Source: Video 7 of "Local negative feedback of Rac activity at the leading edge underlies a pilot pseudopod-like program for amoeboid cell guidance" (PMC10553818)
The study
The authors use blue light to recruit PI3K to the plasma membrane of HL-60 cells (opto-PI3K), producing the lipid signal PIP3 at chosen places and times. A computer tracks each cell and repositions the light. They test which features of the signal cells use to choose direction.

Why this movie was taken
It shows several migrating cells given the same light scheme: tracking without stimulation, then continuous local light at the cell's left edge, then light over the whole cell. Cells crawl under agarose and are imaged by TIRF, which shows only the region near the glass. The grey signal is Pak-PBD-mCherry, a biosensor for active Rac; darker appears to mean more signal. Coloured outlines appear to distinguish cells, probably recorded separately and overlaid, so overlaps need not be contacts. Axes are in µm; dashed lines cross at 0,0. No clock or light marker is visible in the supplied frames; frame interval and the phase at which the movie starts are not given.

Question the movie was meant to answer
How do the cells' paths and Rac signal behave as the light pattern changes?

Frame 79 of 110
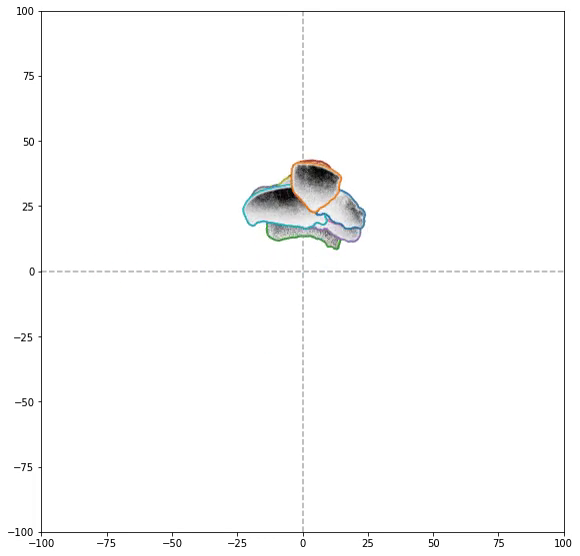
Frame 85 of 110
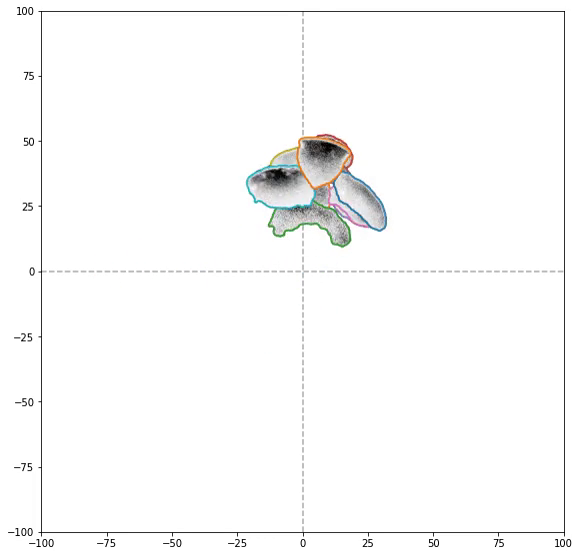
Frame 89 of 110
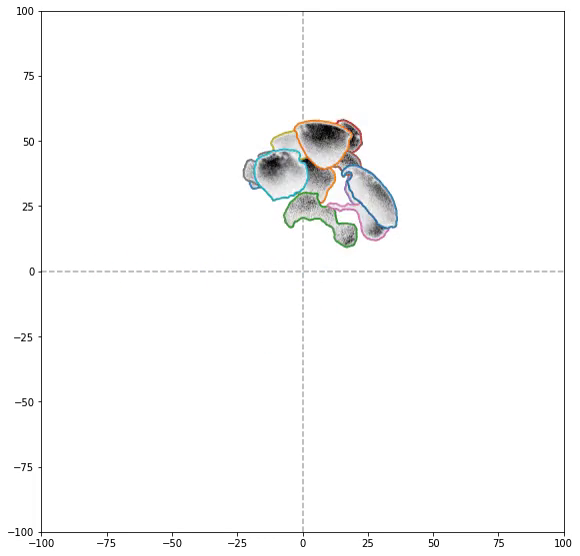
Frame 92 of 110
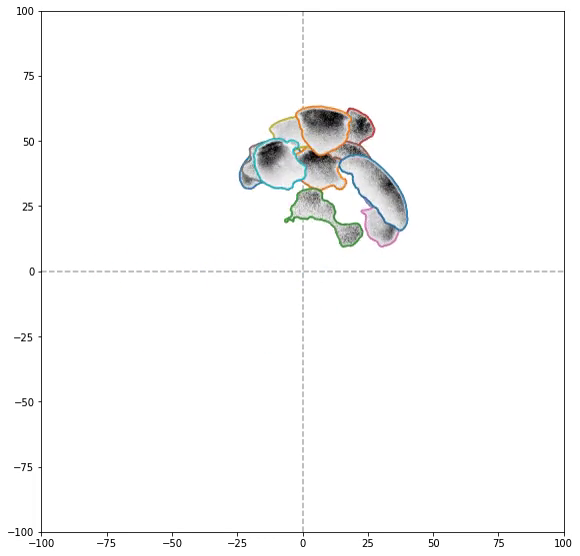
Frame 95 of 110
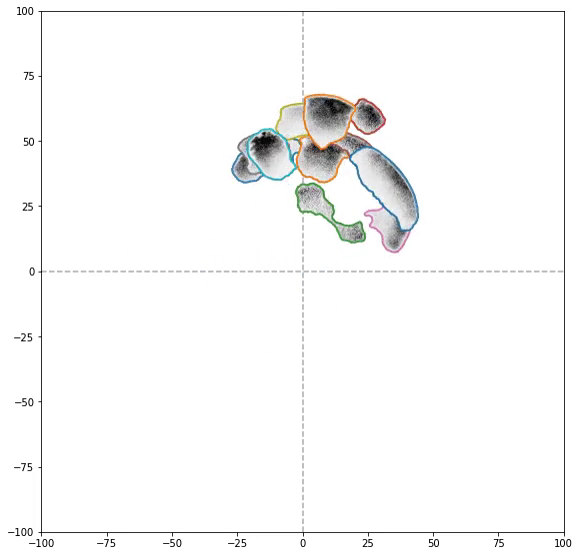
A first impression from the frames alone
Some cells appear to turn the opposite way rather than simply fail to turn. Seen: the second blue-outlined cell extends toward negative x with its Pak-PBD-rich rounded end pointing toward negative x and y, a reorientation about as sharp as in the strongest right-turners. Cyan and grey cells also lie leftward. Inference: a weak response to rising PIP3 predicts near-straight running, whereas a sharp left turn suggests a sign choice, such as residual left-flank Rac bias beating the right-flank increase or an unequal light history on the two flanks. Models with variable PIP3 responses do leave some cells unreversed, but an opposite turn is a stronger outcome than no turn.

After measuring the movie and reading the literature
A few cells keep turning the old way
When the light spread from a cell's left edge to the whole cell, about 8 of 12 cells in this movie ended up to the right, but about 3 ended up to the left, the side they had already been turning towards, and the authors' own plots include such cells.

What could not be tested comes first. The link between a cell's own turning before the switch and its later direction, its PIP3 response, and whether it received whole-cell light cannot be checked here: cells overlap until about frame 88, and neither PIP3 nor the whole-cell light is shown.

What is seen is simple. Left-edge spots run from frame 12 to 60. During them the pooled cells turn left, at about +0.11 rpm, and afterwards right, at about -0.05 rpm. The same measure on the single cell in S6 Video recovers its reversal. At frame 110, by eye, 8 of about 12 cells lie right, 1 straight and 3 left. Left is the side the spots had been driving cells towards, so ending left is failure to reverse; calling it the opposite turn misreads the reference direction.

Nor are the left cells the sharpest by bearing: -23 and -36 degrees, against +57 to +75 for four right cells. The second blue cell comes out from behind others at about frame 88, which makes it look sudden. It does then face left, with Rac signal on its left side, but its lower tip does not advance. The cyan cell is already left of centre by frames 74-82, runs nearly straight at 88-92, then heads 53 degrees left by the end. One such cell supports neither pure carry-over nor a purely late choice.

The source paper already plots this. Fig 5A sketches a leftward 'running start' outcome, 5C includes left-going tracks and 5D a few counterclockwise cells; the text claims only a net bias. Uniform light without prehistory sends cells both ways (Fig 2E, S2B). In S11 Fig about 3 of 12 cells lack the faster right-side PIP3 rise. The nearest other paper, a model of this assay, has one version that keeps turning counterclockwise, and a fuller version in which some sampled cells do not reverse, in agreement with experiment.

My reading, an inference at about 0.8, is ordinary incomplete reversal, from carried-over left bias or a chance left/right choice; I cannot separate them. Against carry-over stands cyan's near-straight interval; against chance alone, the 8-to-3 excess of right cells. Weak PIP3 response, late wandering or misplaced light may contribute. Three cells cannot establish a separate left-turning class. What is left as new is a description of two cells, so interest is low.

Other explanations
Causes may overlap, so these do not sum to 1. 1) Unequal or weak PIP3 response, 0.3 as contributor: in S11 Fig phase III about 3 of about 12 cells (my reading of overlapping lines) have a flat or slower right-side rise. No PIP3 channel here, and cells are not matched. 2) Light delivery fault, 0.1: spots of several colours lie on left edges to frame 60, but they cannot be assigned to every cell and global light is not drawn. 3) Display artefact: 0.05 for leftward motion itself (cyan is on top and segmented); high for the second blue cell's abruptness. 4) Late spontaneous wandering, 0.25 as contributor: the clearest left heading is at frames 105-110, nearly 4 min after the switch at the inferred interval and outside the paper's 2-min window. 5) A separate left-turning class or sign switch, 0.05: bearings of 11 cells run -36 to +75 deg with 1 near-straight; 3 left cells cannot establish a class.

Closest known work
PMC10553818 (source, opened): same experiment; left-going and CCW cells are plotted, not explained. PMC12874148 (opened), the nearest other paper: models this very assay. The WPI model keeps turning CCW, WPI-PIP3 reverses, and with sampled parameters there are 'cases where reversal rotation does not occur, in agreement with experimental results'. It does not say whether those cases go straight or left in WPI-PIP3 (in the passages I read). PMC10150694 (passages opened): HL-60 cells at symmetric forks choose randomly and late; different assay. PMC3897492: abstract only. Left as new: only the shapes and Rac positions of 2 left-going cells in this movie, which is description, not a mechanism.

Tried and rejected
Separating overlapping outlines by colour before about frame 88 failed. Left-side union centroids mix 2-3 cells and were not used as a track. Cyan segmentation failed at frame 104; that position was interpolated and the blue value discarded. First S6 segmentation failed, then worked and recovered the known reversal. Measuring green's lobe areas failed (incomplete outlines, filled areas jumping 17-220 um2), so the dumbbell is by eye only. My earlier leaning towards a late choice was withdrawn: cyan is already left-shifted by frames 74-82. Frame differences show no repeated frames. Two searches gave nothing closer.

